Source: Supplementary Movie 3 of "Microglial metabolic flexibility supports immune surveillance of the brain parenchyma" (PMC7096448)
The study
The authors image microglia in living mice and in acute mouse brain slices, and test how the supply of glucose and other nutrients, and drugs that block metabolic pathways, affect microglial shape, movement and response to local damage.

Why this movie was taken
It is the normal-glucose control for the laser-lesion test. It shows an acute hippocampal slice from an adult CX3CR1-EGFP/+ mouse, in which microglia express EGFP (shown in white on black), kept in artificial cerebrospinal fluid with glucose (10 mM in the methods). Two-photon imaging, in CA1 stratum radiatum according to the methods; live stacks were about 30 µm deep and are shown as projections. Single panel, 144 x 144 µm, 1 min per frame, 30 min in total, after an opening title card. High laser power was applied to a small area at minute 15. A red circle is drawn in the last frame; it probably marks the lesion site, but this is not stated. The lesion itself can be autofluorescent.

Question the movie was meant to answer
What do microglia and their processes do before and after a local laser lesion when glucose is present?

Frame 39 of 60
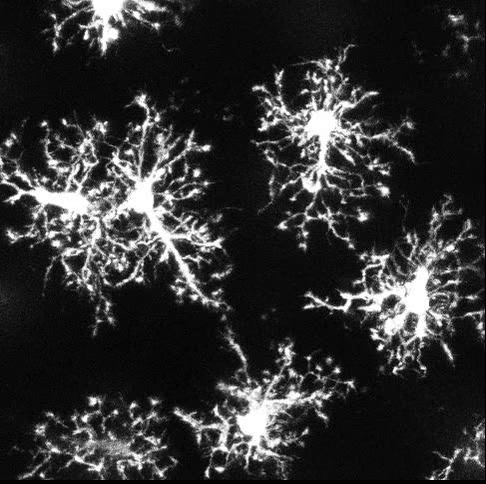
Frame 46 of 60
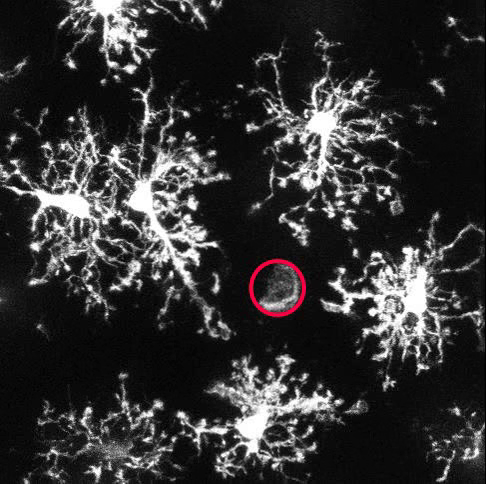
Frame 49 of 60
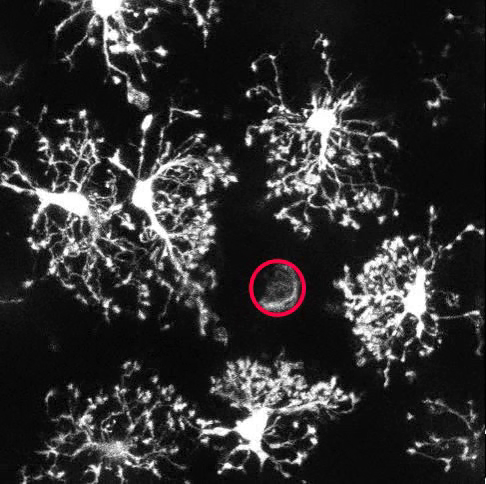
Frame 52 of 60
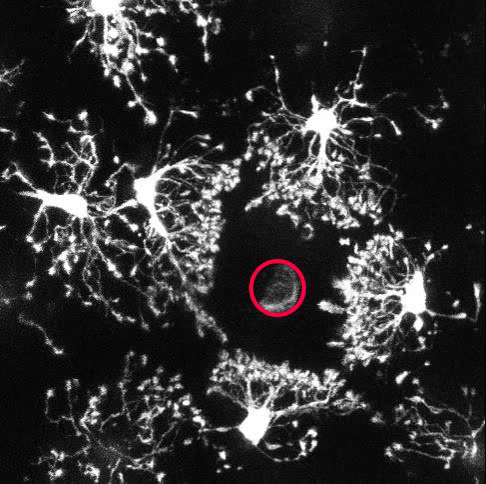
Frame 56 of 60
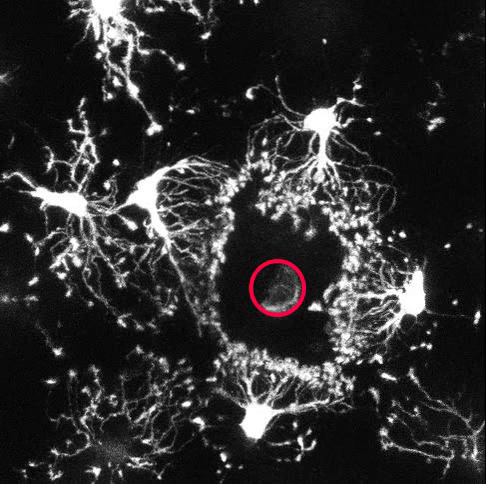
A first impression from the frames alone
Tips swell around the whole arbor first, and polarity is selected afterwards. In the first frames after the lesion (46-48), branch ends become lobed or bulbous on rear and side branches as well as lesion-facing ones. Over the next few minutes the rear bulbs are lost and the front bulbs multiply. This looks like a two-step response: a fast cell-wide or field-wide activation, then local selection by the gradient. Known nucleotide-P2Y12 signalling explains the steering but does not by itself require an isotropic first step. A sudden ATP wave that briefly saturates the receptors everywhere, or a cell-wide calcium or cAMP/potassium change, could produce it. The step is inferred, because signalling was not imaged.

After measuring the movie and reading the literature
Wound-facing microglial tips thicken first, not all tips
In the first minutes after a laser wound, tips facing the wound thickened in all four nearby microglia of this movie while tips facing away did not consistently thicken in any of them, so the proposed all-round swelling step is not seen at one-minute sampling.

First, what cannot be tested here: one frame a minute, with a gap at the lesion that may be longer, cannot exclude an all-round phase lasting seconds, and no signal was imaged. The claim also came with a mechanism, for which this movie holds no test.

What can be tested is whether branch ends swell around the whole cell in the first sampled minutes. They did not do so consistently. In the slice with glucose, wound-facing tips thickened in 4 of 4 near cells against two baselines and at three thresholds; tips facing away thickened against both baselines in 0 of 4. Pooled, front tips gained 0.23-0.39 um, side tips did not change and rear tips lost 0.12-0.17 um. These differences are about one pixel, from four cells in one slice.

The picture is not perfectly clean. Side tips widened modestly in the right cell, one of those the first reader named, and marginally in the bottom cell. Flanks gained 9% of area in the first step before losing it. Single-frame rises in rear bulbs occur at frame 47 in one cell and at frame 49 in the pooled data. Rear narrowing holds at every setting in only 2 of 4 cells, and rear bulb area was already falling before the lesion. So I claim no general rear narrowing, only no consistent rear swelling. Rear area loss passes its earlier range from the second post-lesion frame. Jumps at 40/41, 45/46 and 50/51 look like pauses; the first gave no consistent front thickening, though it moved side widths slightly.

In vivo, front tips thickened (up in 3 of 4 cells), pooled side and rear tips did not, and rear tips did not narrow either. In aglycemia no sector thickened, front included, so that movie is a weak test. The EGCG and Torin-1 movies lack a usable before/after pair.

The knobs behind the first reader's impression are real, but wide tips were already present in every sector before the lesion, and rear branches end in clubs and fragments as they withdraw.

The source shows this movie in Fig. 3k and plots convergence; its other lesion figures do the same. Thickened bulbous endings near laser injury (PMC4424843) and rear retraction during extension toward ATP (PMC13296839) are in print. The best reading is known, polarised process chemotaxis; its molecular cause is inferred, not shown here.

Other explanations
1) Isotropic activation, then selection (first reader): about 8% as a step hidden by sampling. For: side widening in the right cell, flank area gain at 45->46, scattered knobs. Against: rear widening in 0 of 4 near cells; no pooled rear or side widening in vivo. Needed tests that cannot be run here: faster imaging, a signalling sensor, P2Y12 or THIK-1 block.
2) Broad front including flanks, not truly isotropic: about 7%. For: side widening in 1-2 of 4 cells and flank area gain. Against: pooled side tips unchanged. It would still be a polarised response.
3) Refocus or z-shift at the 45/46 pause: about 3% as the main cause. For: similar jumps at 40/41 and 50/51. Against: 40->41 gives no consistent front thickening. It may add to side changes.
4) Photodamage swelling of whole cells: about 2%. Against: no pooled rear or side thickening.

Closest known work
Nearest for the thickening: PMC4424843 (opened, passages). Processes close to a laser injury thickened their bulbous endings and spread toward it; most non-primed cells had one calcium transient, in processes beside the injury. Same: thickened tips after laser injury. Differs: cortex in vivo, no rear-tip measure in the passages read. Nearest for the rear: PMC13296839 (opened, passages). Processes facing an ATP pipette extend while those facing away retract on a similar timescale. Same: front/rear asymmetry in slices. Differs: ATP or amyloid stimulus. Also opened by passages: PMC5783715 (directed motility needs P2Y12, not THIK-1), PMC6916289 (ablation convergence at 30 s sampling), PMC7798195 (membrane potential and chemotaxis), PMC10929239 (process speed toward ATP). Left as new: only the angle-resolved tip widths, which add detail and no new step.

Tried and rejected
Blob counts by DoG/Hessian were too noisy per sector; the radius-3 bulb fraction at low threshold was near saturation. TV-L1 flow at 45->46 gave implausible motion away from the lesion, probably from the new disc and circle. The first in vivo width run failed on a script error and was fixed in a check. My earlier reading that rear tips narrow in general was dropped: it holds in 2 of 4 slice cells and not in vivo. Torin-1 bulb numbers were cut off in the output and are not used.

